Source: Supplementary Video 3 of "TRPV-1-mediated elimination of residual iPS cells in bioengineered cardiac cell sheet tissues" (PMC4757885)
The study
The authors culture human induced pluripotent stem (iPS) cells, and heart cells derived from them, at raised temperature or with chemical agonists of the heat-sensitive ion channel TRPV-1, and compare how the cell types respond. The wider aim is safer bioengineered cardiac cell sheets for transplantation.

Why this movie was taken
It is one of a set comparing iPS cell-derived cardiomyocytes kept at 37 °C or 42 °C for 1 or 2 days; this one is the 42 °C, 1 day condition. It is a single-panel transmitted-light view that looks like phase contrast, with no fluorescent marker. Original magnification ×10. The cells were probably puromycin-purified cardiomyocytes (201B7 line) in DMEM with 10% FBS, but this is not stated for the movie itself. No scale bar or clock is printed, and the frame interval is not given; the file has 73 frames, about 46 of them distinct, so some are repeats.

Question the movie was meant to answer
What is the condition of the cardiomyocytes after one day at 42 °C, and what activity, if any, do they show?

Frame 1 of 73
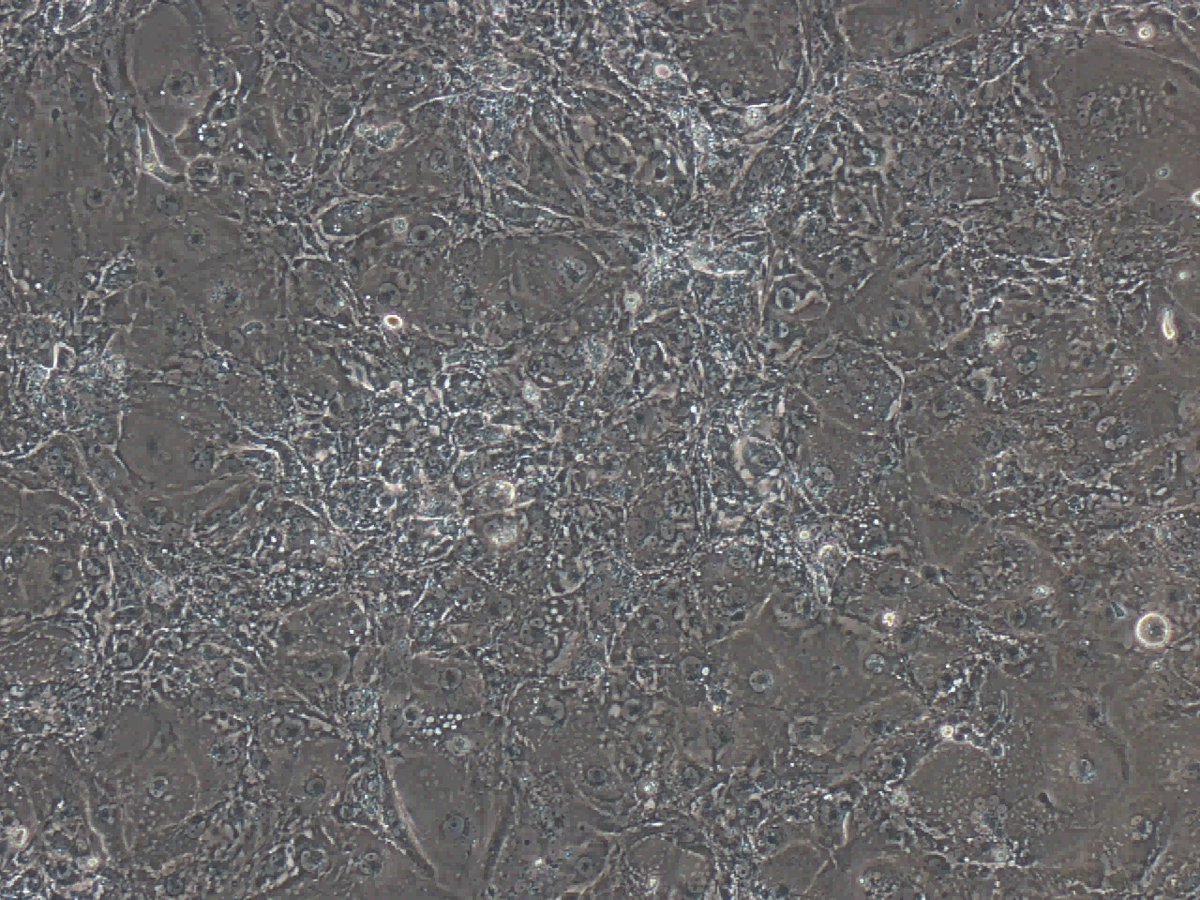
These heart cells, made from human iPS cells, form an attached, nearly continuous layer after a day at 42 °C, and their overall structure has survived. Broad, very flat cells with clear nuclei and nucleoli, some apparently with more than one nucleus, spread between denser, granular tracts where narrower cells pile up and overlap. Only a few rounded, refractile cells, probably dying or detached, sit on the layer, so there is no mass rounding or peeling, although losses before filming cannot be judged.

In cardiomyocytes generally, an action potential opens L-type calcium channels, the sarcoplasmic reticulum releases more calcium, and myosin pulls on actin until calcium is pumped away. Gap junctions pass the excitation on, so neighbours contract together, and immature iPS-derived cells often fire without outside pacing. Heat speeds channel and pump kinetics but also strains protein folding, which heat-shock chaperones counter; TRPV-1, where present, could add calcium entry.

The experiment asks whether this machinery still works after the heat. A single frame cannot show beating; later frames should reveal whether the dense tracts shorten and relax rhythmically, tugging the flat cells beside them. With no label, cell identity rests on the probable puromycin selection, and some of the flat cells could be non-muscle.

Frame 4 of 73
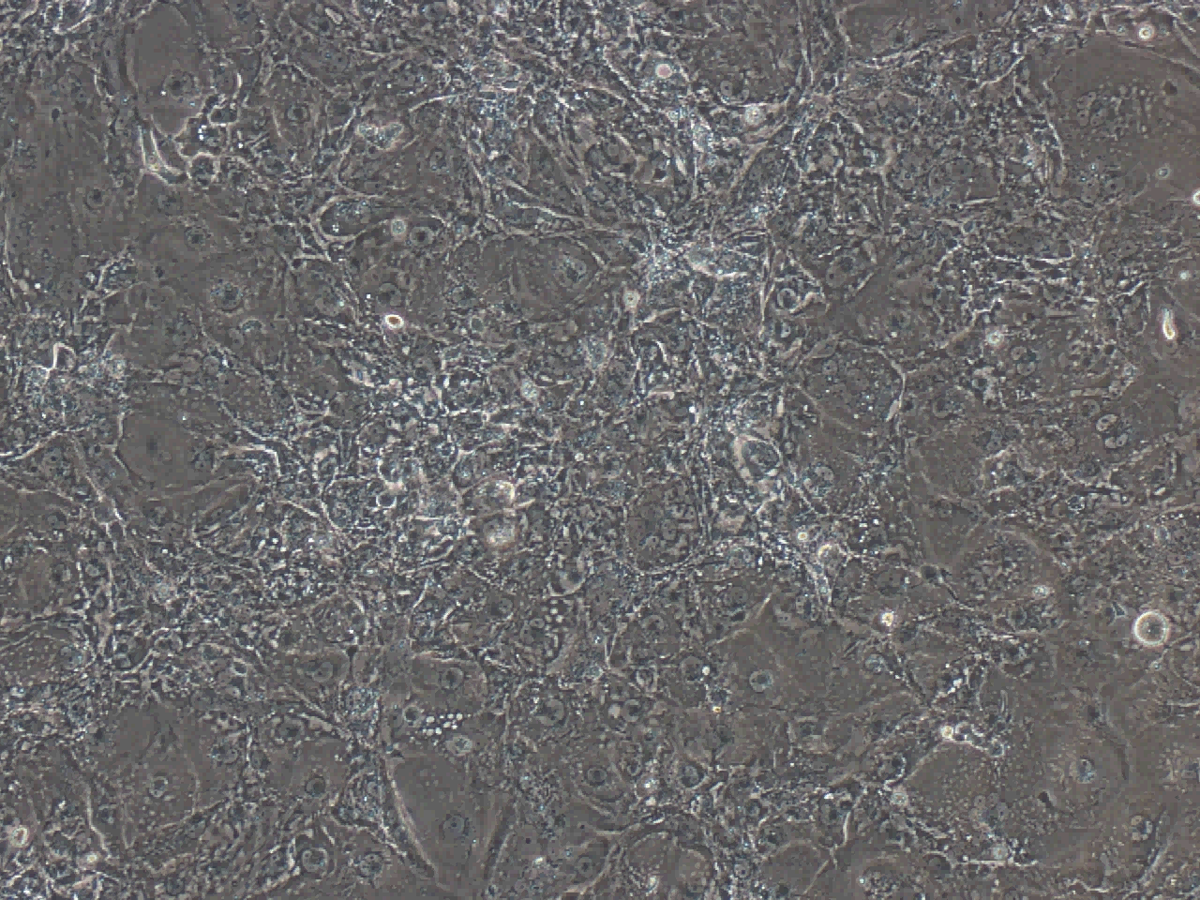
The cardiomyocytes contract together across the whole layer, so the excitation and contraction machinery still works after a day at 42 °C. Frames 1–3 are still; within the one step to frame 4, cell borders and granular cytoplasm in every part of the field shift at once. The clearest single mark is the bright pointed border below the large flat cell at the upper left, which is pulled inward by about an eighth of a nucleus's width. Some nuclei, the small refractile cell and the rounded pair in the central tract barely move, and neighbouring regions move in different directions, so the culture has not simply drifted.

The motion is organised as many small patches drawing inward, mostly flat cells and thin-bordered groups, while the dense tracts between them are stretched. Probably myofibrils in the flat cells shorten, and adhesions and cell–cell junctions pass the pull to the tracts.

Onset in all regions within one frame step suits an action potential spreading through gap junctions faster than the camera samples. In other iPS-derived cardiomyocyte sheets, spontaneous excitation travels over the sheet and sets off near-synchronous motion (PMC7511828).

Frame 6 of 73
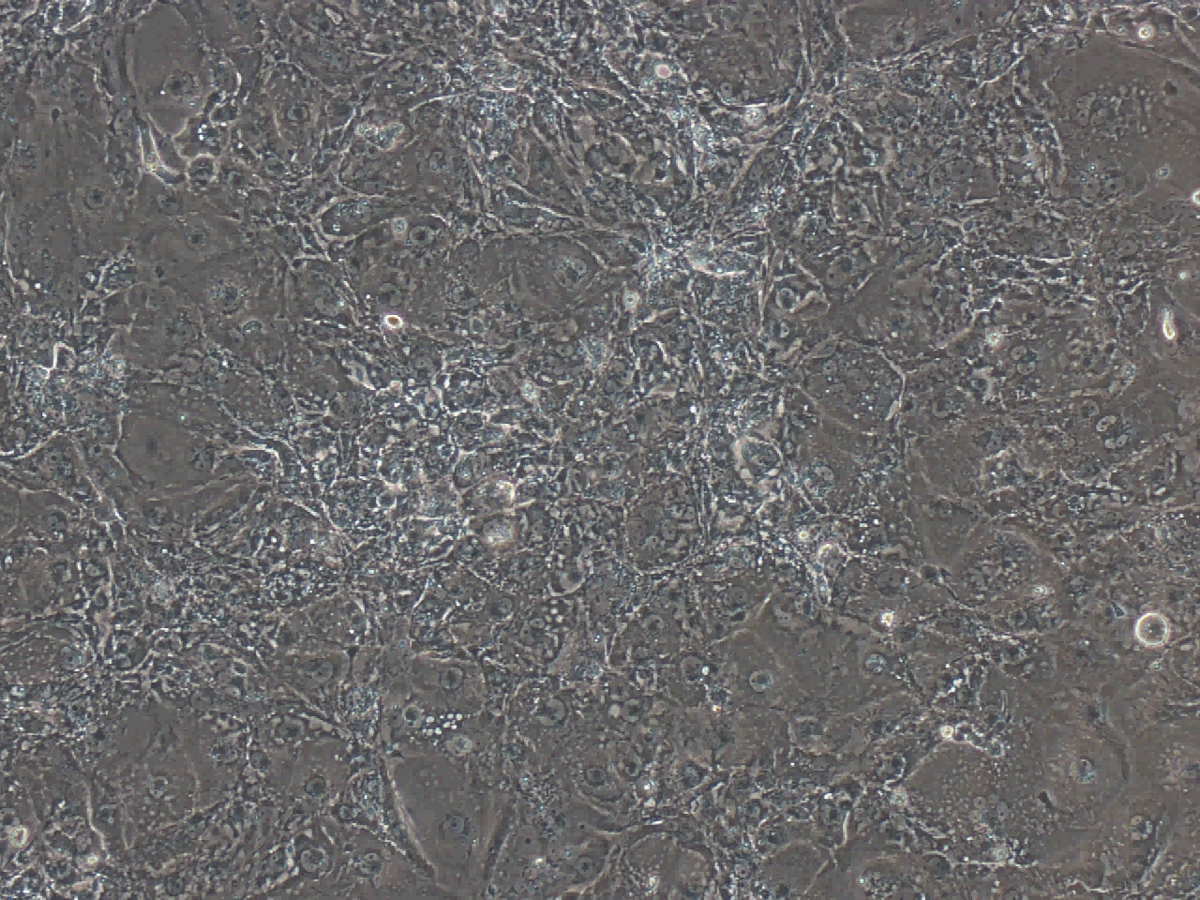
The whole layer is now relaxing after its contraction. Displacement is greatest at frame 5, one step after onset, and by frame 6 the cells have recovered more than half of it in every region. The pointed margin at the upper left slides back toward its starting place, the inward-drawn flat cells spread again, and the stretched dense tracts shorten back.

Fast shortening followed at once by return along the same path is what a heartbeat looks like, and slow edge crawling would not do this. In cardiomyocytes generally, SERCA pumps and the sodium–calcium exchanger clear calcium, myosin lets go, and titin and adhesions restore length. All regions recover at a similar pace, so no relaxation wave can be resolved at this frame spacing.

The lower granular body of the central pair shifts slightly in one direction through both contraction and relaxation, so it does not follow the beat. The small refractile cell and the upper cell of the pair hold nearly still because little strain reaches those points, which is no sign that the layer around them is quiet.

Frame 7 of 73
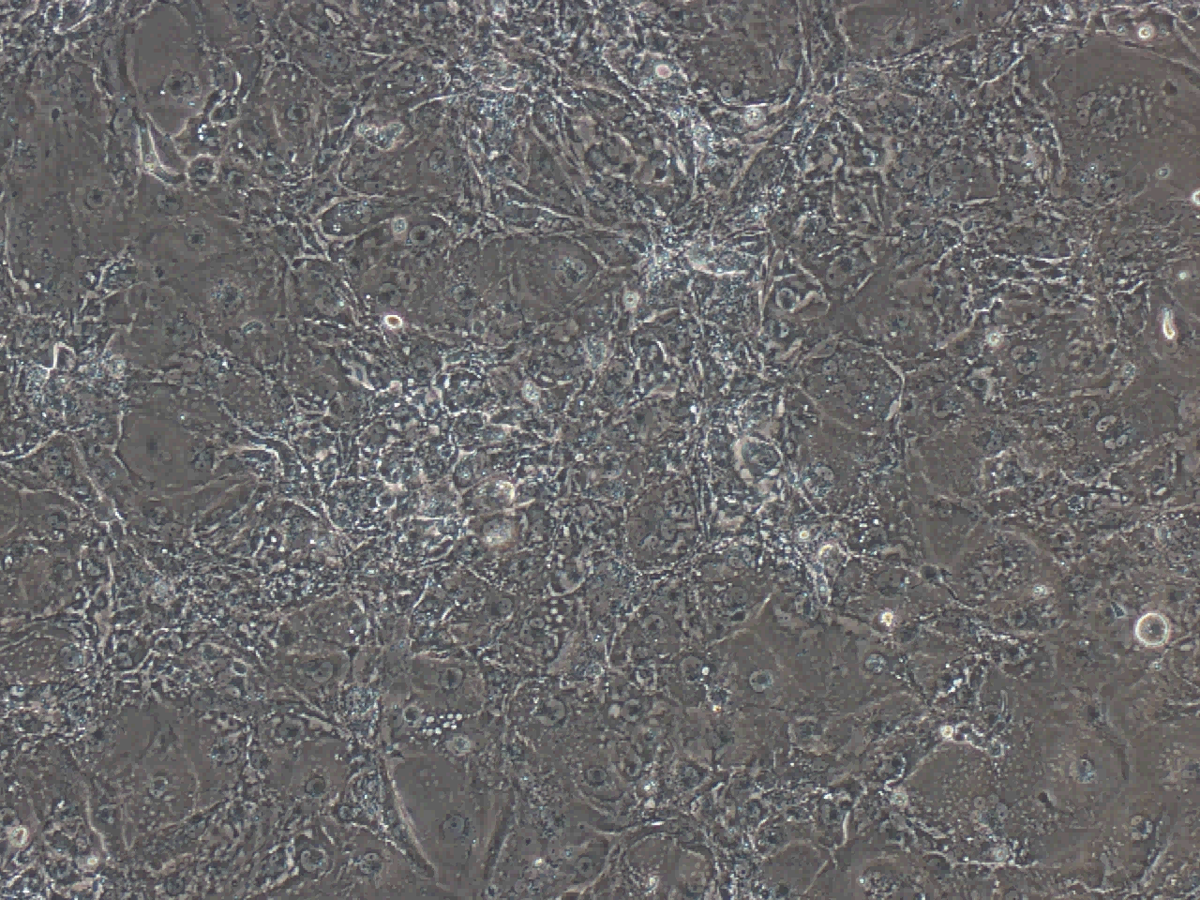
Relaxation continues through this step across the whole layer, leaving the cardiomyocytes about three-quarters of the way back to rest. The pointed margin at the upper left, the flat cells and the dense tracts all move a little further toward their frame 1 positions, with no region lagging clearly behind.

Return is fast at first and now slows. In cardiomyocytes generally, the calcium transient falls steeply as SERCA refills the store and then tails off; as cytosolic calcium drops, troponin–tropomyosin blocks myosin binding again and passive elasticity finishes the job. A viscous, adherent layer would also creep over the last part.

Contraction and most of the relaxation therefore fit into about four frame steps, although the frame interval is unknown and no duration can be given. A single beat gives no rate. The layer stays attached through the pull, with no border opening or cell rounding, so its adhesions and junctions withstand the force after the heat.

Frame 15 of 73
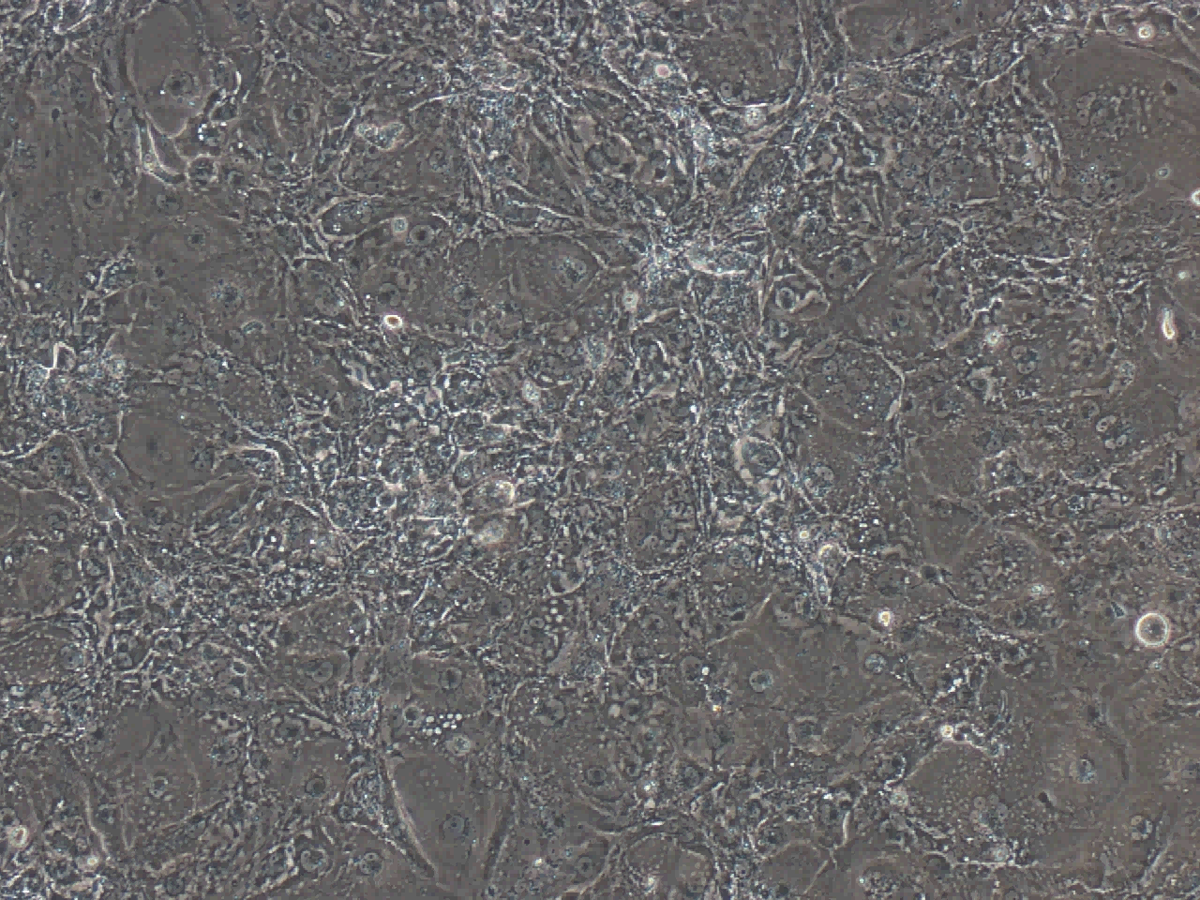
The cardiomyocytes finish relaxing and then rest, with no new contraction in this interval. The last part of the return is slow and shared by the whole layer: about a quarter of the peak displacement remains at frame 7 and roughly an eighth at frame 15. Low cytosolic calcium, with titin and adhesions restoring length, would give this quiet phase, though compression lag could make the tail look slower than it is.

The lower granular body of the central pair behaves differently. It slides toward the dense side of the tract throughout the pause, at much the same slow pace as during the beat, while the upper cell and the thin border between them stay put. Two small refractile bodies lying over flat cells elsewhere shift the same way over the same frames.

Motion that ignores the beat and is shared by distant bodies suggests loose cells or debris, perhaps carried by slow medium flow, better than a pull from a contracting neighbour. The layer itself stays attached, with no new rounding.

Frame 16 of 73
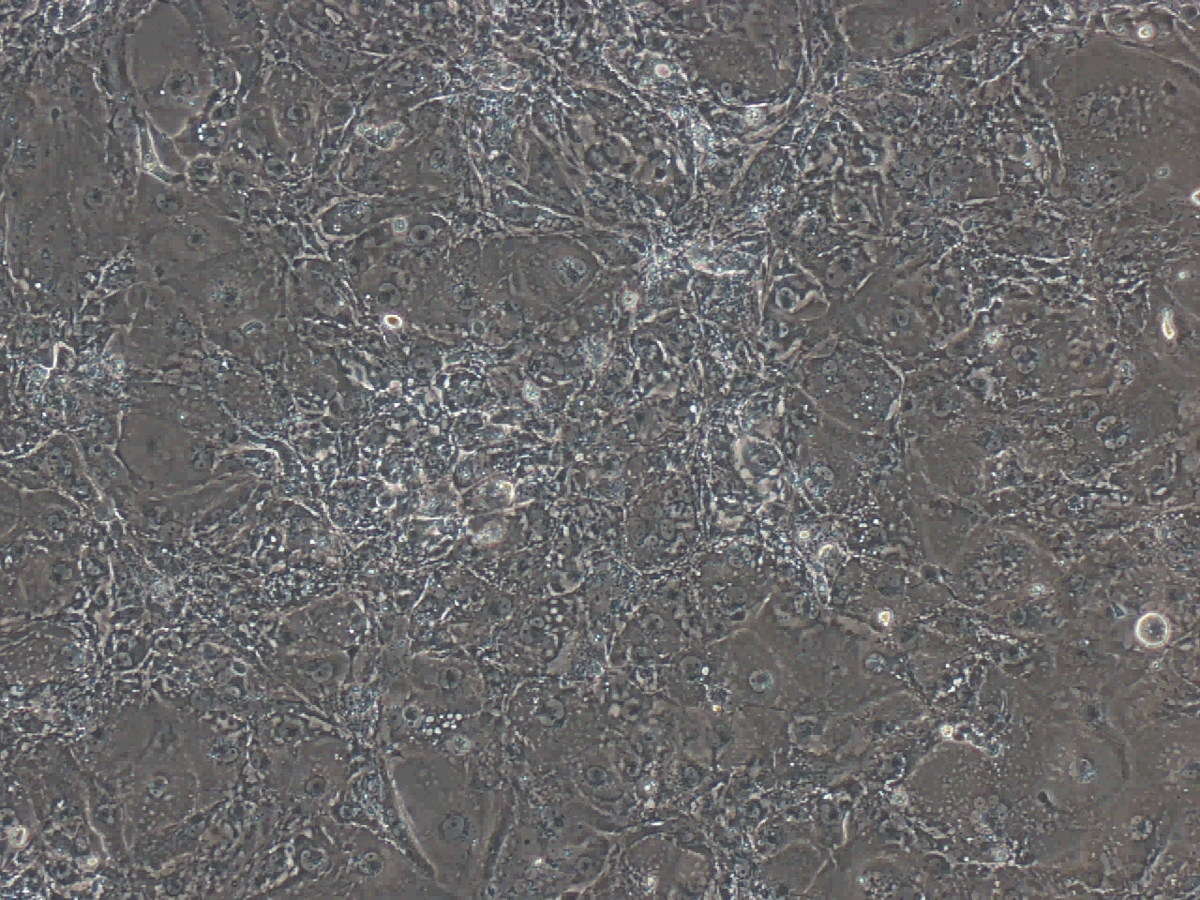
The layer is at rest, and the cardiomyocytes start no contraction over this step. The small displacement left from the beat disappears, so borders, nuclei and dense tracts now lie back close to their frame 1 positions. Fine detail sharpens across the whole field at once because the compressed image is refreshed, so the apparent suddenness of this last return need not be biological.

The near-complete recovery matters: the beat was elastic, and the cells neither stayed shortened, as calcium-overloaded muscle in contracture would, nor tore from their neighbours. In resting cardiomyocytes generally, calcium is low and pacemaker currents slowly bring the membrane back toward threshold, so a pause like this is expected between spontaneous beats.

The lower granular body does not return with the layer. It lies further toward the dense side than at frame 1 and shows a clear oblique oval outline, which supports a loose body sitting on the layer. The sharper image confirms that the borders and nuclei beneath are intact, with no new rounding.

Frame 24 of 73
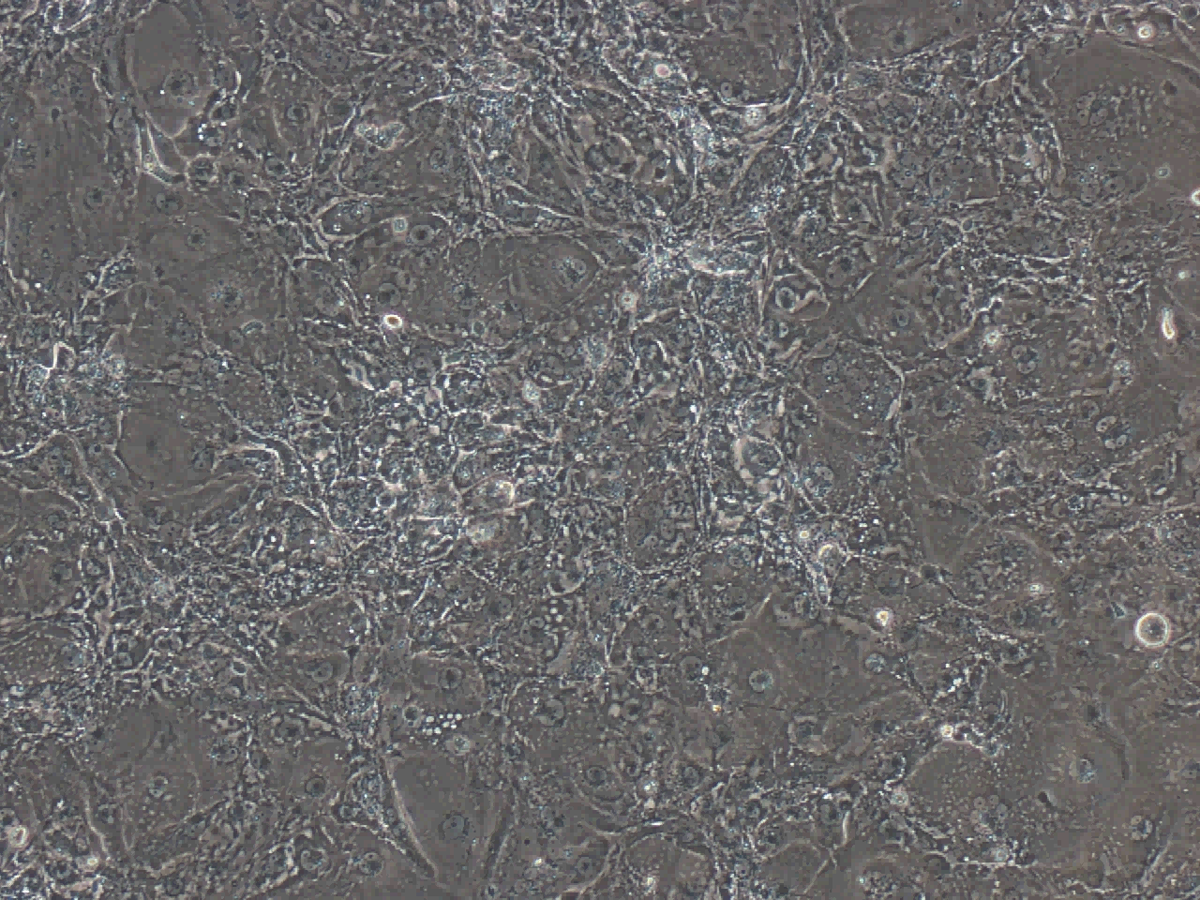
The cardiomyocytes stay relaxed throughout this interval, in the pause between beats. Borders, nuclei and dense tracts do not move measurably in any part of the layer, and the pointed margin at the upper left keeps its resting shape. In spontaneously active iPS-derived cardiomyocytes generally, this is when pumps hold calcium low and inward currents slowly depolarise the membrane toward the next firing threshold. The stillness is a resting phase following a layer-wide beat, so it says nothing against electrical coupling.

The one thing that keeps moving is the lower granular body in the central tract. It continues its slow slide toward the dense side and loses its clear oblique oval outline, while the upper cell, the thin border between the pair and nearby nuclei hold still. Two refractile bodies elsewhere also creep the same way. A body that moves while the muscle under it is at rest is probably loose or dead, carried by slow medium flow or rolling; it is unlikely to be pulled by a contracting neighbour.

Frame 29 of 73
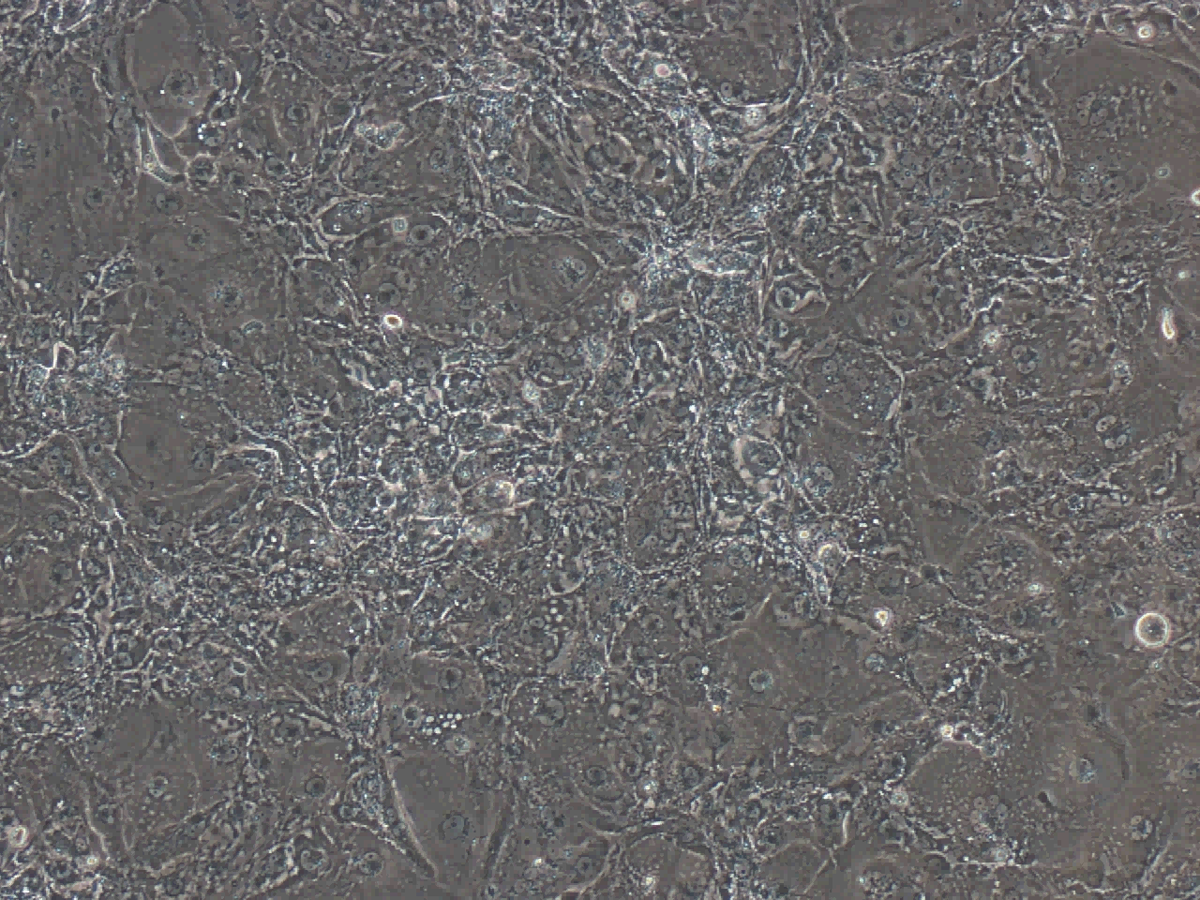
The cardiomyocytes rest until the last step, when the next contraction is just beginning. At frame 29 borders across the whole layer make a very small shift, under a tenth of the displacement seen in the first beat, and in the same directions as that beat. Every region shows it, so the new excitation has probably already reached the whole field, and the first cross-bridges are pulling before visible shortening develops.

The pause before this was silent, which fits spontaneous pacemaking: the membrane drifts to threshold, fires, and L-type calcium current triggers store release. With no pacing described for this culture, the trigger is probably a spontaneous pacemaker within the connected layer, although its site cannot be located here.

The lower granular body creeps a little further toward the dense side and looks more compact, without any link to the onset. The upper cell and the border beside it hold still. Compression blurs the side the body left, so its exact outline is uncertain. The layer remains attached.

